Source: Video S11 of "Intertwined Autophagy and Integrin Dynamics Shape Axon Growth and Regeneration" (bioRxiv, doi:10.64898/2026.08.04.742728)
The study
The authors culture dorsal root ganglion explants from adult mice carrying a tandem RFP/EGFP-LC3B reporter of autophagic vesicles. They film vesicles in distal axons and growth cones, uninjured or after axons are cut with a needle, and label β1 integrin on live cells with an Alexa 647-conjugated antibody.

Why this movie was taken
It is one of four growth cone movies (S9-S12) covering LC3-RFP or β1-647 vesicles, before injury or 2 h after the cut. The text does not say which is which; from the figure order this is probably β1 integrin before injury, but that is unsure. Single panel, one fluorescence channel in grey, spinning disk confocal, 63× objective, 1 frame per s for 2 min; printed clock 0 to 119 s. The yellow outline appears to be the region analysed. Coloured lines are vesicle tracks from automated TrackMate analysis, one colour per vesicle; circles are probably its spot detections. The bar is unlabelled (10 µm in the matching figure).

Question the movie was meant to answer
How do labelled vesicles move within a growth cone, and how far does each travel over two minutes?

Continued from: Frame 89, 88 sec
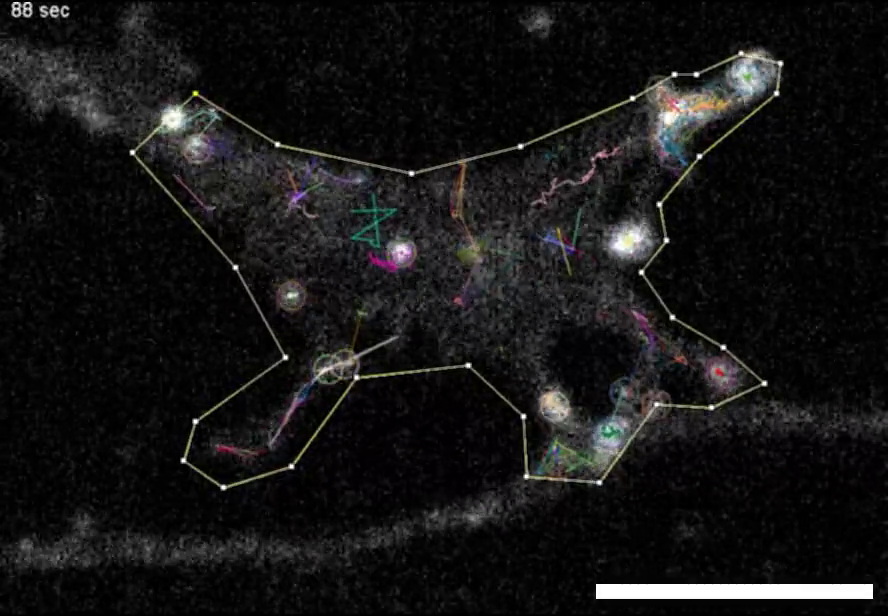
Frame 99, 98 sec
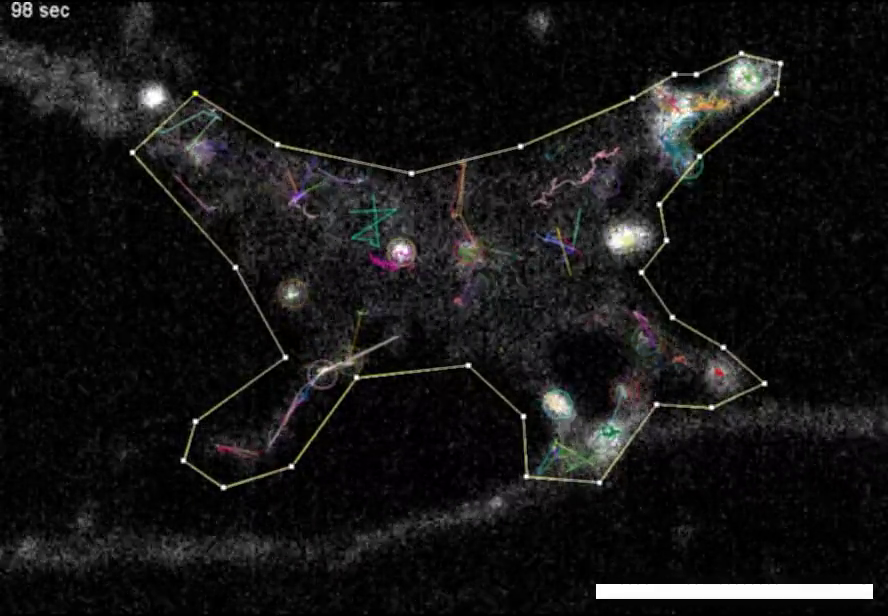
The leading cargo at the axon entry resumes its stop-and-go retrograde trip and passes out of the analysed region into the presumed parent axon. It creeps about 0.6 µm up to 93 s, hesitates, then advances another 0.7 µm or so between 95 and 98 s, at roughly 0.25 µm/s (bar taken as 10 µm). Dynein pulling against a brake or tether fits this rhythm better than steady actin flow, but the label remains unresolved. The earlier sidestep was therefore a detour within a net departure. The trailing spot stays behind and becomes dim and diffuse, probably by leaving focus. The gap reaches about 2.6 µm, so the two cargoes now move independently.

In the crossing neurite, the compact spot stands out again, slips back slightly until 95 s, then moves about 1.5 µm toward the arm by 98 s, if it is one vesicle. That reversal again suggests opposing motors.

The central vesicle and large puncta stay held.

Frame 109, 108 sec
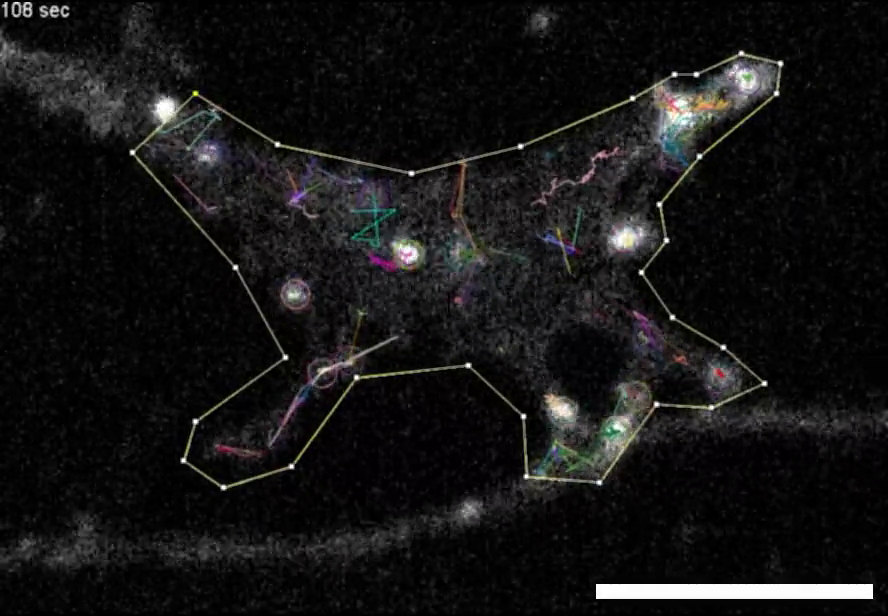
The leading cargo at the axon entry reverses, sliding back about 0.6 µm from the parent axon toward the growth cone (bar taken as 10 µm). It lurches between 100 and 101 s, partly recoils by 103 s, then creeps back to the edge of the analysed region. Opposing kinesin, or an elastic tether after dynein lets go, would fit this rhythm; my "net departure" was premature, although it remains deeper in the axon than before its last advance. The trailing spot sharpens again, so its earlier dimming was probably a focus effect. It and the central vesicle each shift only 0.25 µm or so in the same general direction, so a small shared membrane movement may contribute.

In the crossing neurite, the compact spot also gives back about 1 µm of its 1.5 µm gain, then pauses near 105 s. On the neurite's other side, cargo heads toward the growth cone: bright spots enter from the edge of the field at 99-100 s, and one moves about 2 µm nearer the arm between 103 and 106 s, at roughly 0.75 µm/s, before fading. That speed fits motor transport and shows this side carrying cargo inward as well as outward. The large puncta remain anchored.

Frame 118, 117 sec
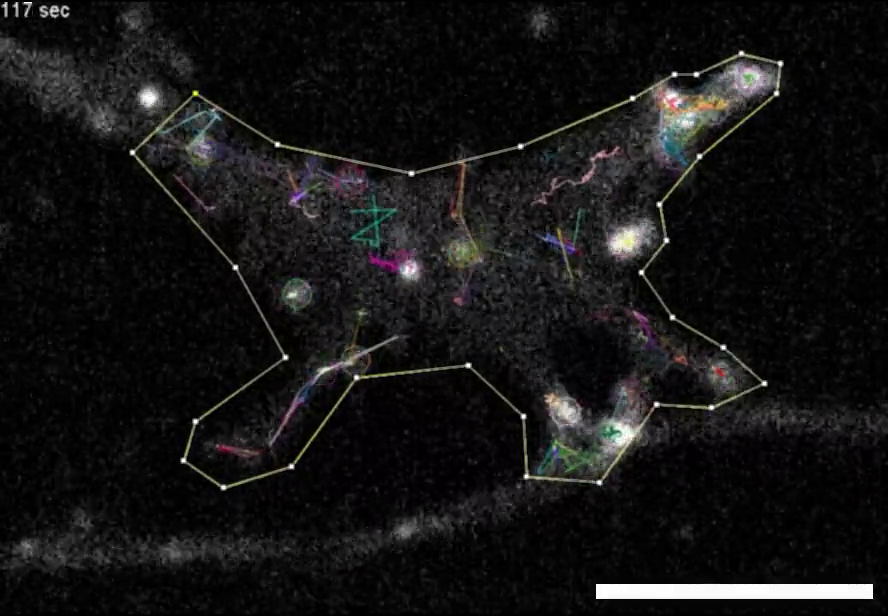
Cargo in the crossing neurite again outpaces anything held in the growth cone, and it moves both ways. A punctum appears on one side at 110 s, edges toward the arm until 114 s, then is gone by 116 s just as the anchored punctum at the crossing brightens and stretches. If this is one carrier, it covered roughly 4 µm in two seconds (bar taken as 10 µm), a fast microtubule run ending in overlap or docking. The compact spot on the opposite side drops back a further 2.4 µm from the arm, most of it in one burst between 110 and 111 s, then stops; motor engagement followed by tethering would fit.

At the axon entry, the leading cargo recovers its last slide, moving about 0.75 µm into the parent axon mostly by 110 s, so dynein-driven net retrograde movement survives the reversals. The central vesicle shifts about 0.5 µm sideways, then holds, still confined. The other large puncta remain anchored.

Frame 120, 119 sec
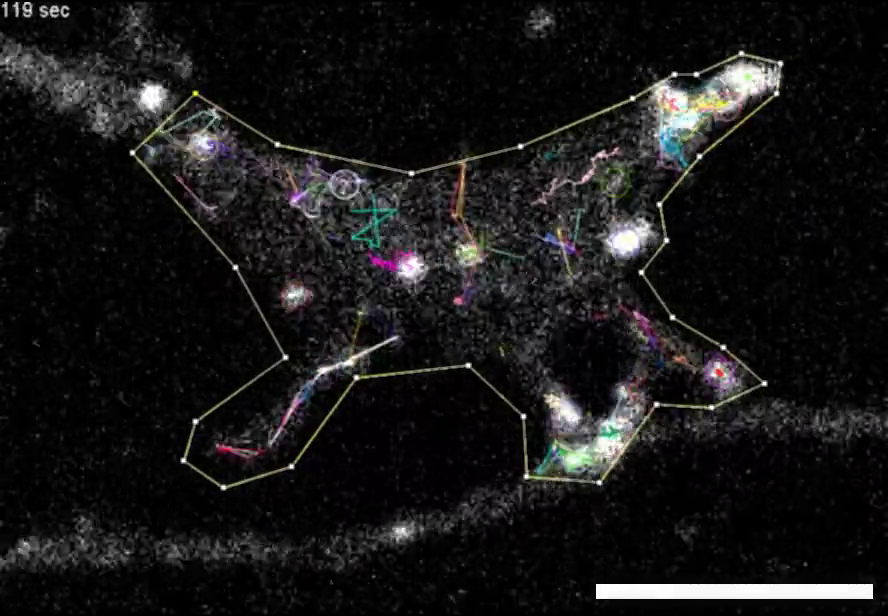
The crossing neurite's fast carrier probably did not dock for good at the anchored punctum but is now moving on through the arm. The stretched signal there lengthens by 118 s, and at 119 s a separate bright spot sits about 1.7 µm further along the neurite, on the side away from where the carrier came (bar taken as 10 µm). A motor run of about 1.5-2 µm/s after a brief hold would explain this, so overlap is likelier than the docking I offered at 117 s. A second carrier, or part of the anchored cluster splitting off, remains possible. The whole image brightens in this last frame, so brighter puncta elsewhere are not biological change.

The leading cargo in the parent axon, the central vesicle and the large puncta hold. Over two minutes, most growth cone cargo stayed within about a micrometre and one departed haltingly, while the longest, fastest runs followed the crossing neurite. This motion alone cannot settle β1 versus LC3.

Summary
In neurons, motors carry endosomes and autophagosomes along microtubules, while actin and adhesions tend to hold cargo in the growth cone. Here the label, probably β1 integrin but possibly LC3, marks both behaviours. Most large puncta stayed nearly in place for two minutes, as tethered vesicles or, if β1, surface adhesion clusters would. One vesicle near the axon entry left haltingly: it drifted outward until about 18 s, turned back, ran at about 0.5 µm/s at 32-33 s, overlapped a resident punctum by 34 s, separated at 69-80 s, and entered the presumed parent axon after 88 s despite a reversal around 100-108 s. Dynein working against a brake or tether would explain this. I called the central vesicle confined, but its small shifts add up to about 1.4 µm away from that axon. The fastest cargo followed the neurite crossing one arm, leaving it at 9-20 s at up to 2.5 µm/s; others ran toward the arm from one side at 38-42 s and from the other at 43-47, 103-106 and 114-116 s. Distances assume a 10 µm bar.

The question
Partly answered. Growth cone vesicles mostly jitter or creep, covering under about 1 µm net, as the large puncta show at 0, 49 and 119 s. The central vesicle moved about 1.4 µm (0, 49, 88, 119 s). The departing vesicle moved about 5-6 µm net (14, 49, 88, 119 s), if its identity held through the overlap. The longest run, about 18 µm (9-20 s), and the other fast runs probably belong to the crossing neurite. Distances for faint vesicles are unreliable, since detections flicker and zigzag tracks may be linking errors. This movie alone cannot settle the label. Of the four companion growth cone movies, S10 and S12 carry a red line, probably marking the cut; this one does not, and its discrete puncta and outline resemble S12 rather than the hazier S9 and S10. That supports β1 before injury without proving it. In S12 most puncta also end near where they began, but two cells cannot show whether injury changes movement.

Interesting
1. Cargo repeatedly slowed or paused near the neurite crossing (3-9, 42-58, 116-118 s), and a second vesicle following the first hovered 2-3 µm short of the arm for most of 58-110 s. Contact might hinder microtubule transport there. Moderately sure of the pauses, unsure of the cause. Test: image tubulin and the membranes of both cells, and compare pause rates at crossings and on bare stretches.

2. Two cargoes at the axon entry sat together from 34 s, then only one left. This could be an organelle contact or a shared stopping place where motor state decides departure. Fairly sure they separated; contact itself is a guess, because overlap in depth would look the same. Test: two-colour, super-resolution imaging of β1, LC3 and endosome markers, with dynein inhibition.

3. The central vesicle drifted outward at about 0.7 µm/min, opposite to usual actin retrograde flow. The punctum beside the clear gap also shifted, by about 0.9 µm and mostly after 70 s, in roughly the same direction, while the arm-tip and other large puncta barely moved, so this is not drift of the whole field. Local membrane or cytoskeletal movement would affect both; slow kinesin pulling or microtubule advance remains possible for the vesicle. Sure of the shifts, unsure of the mechanism. Test: co-image actin and microtubules, then perturb each.

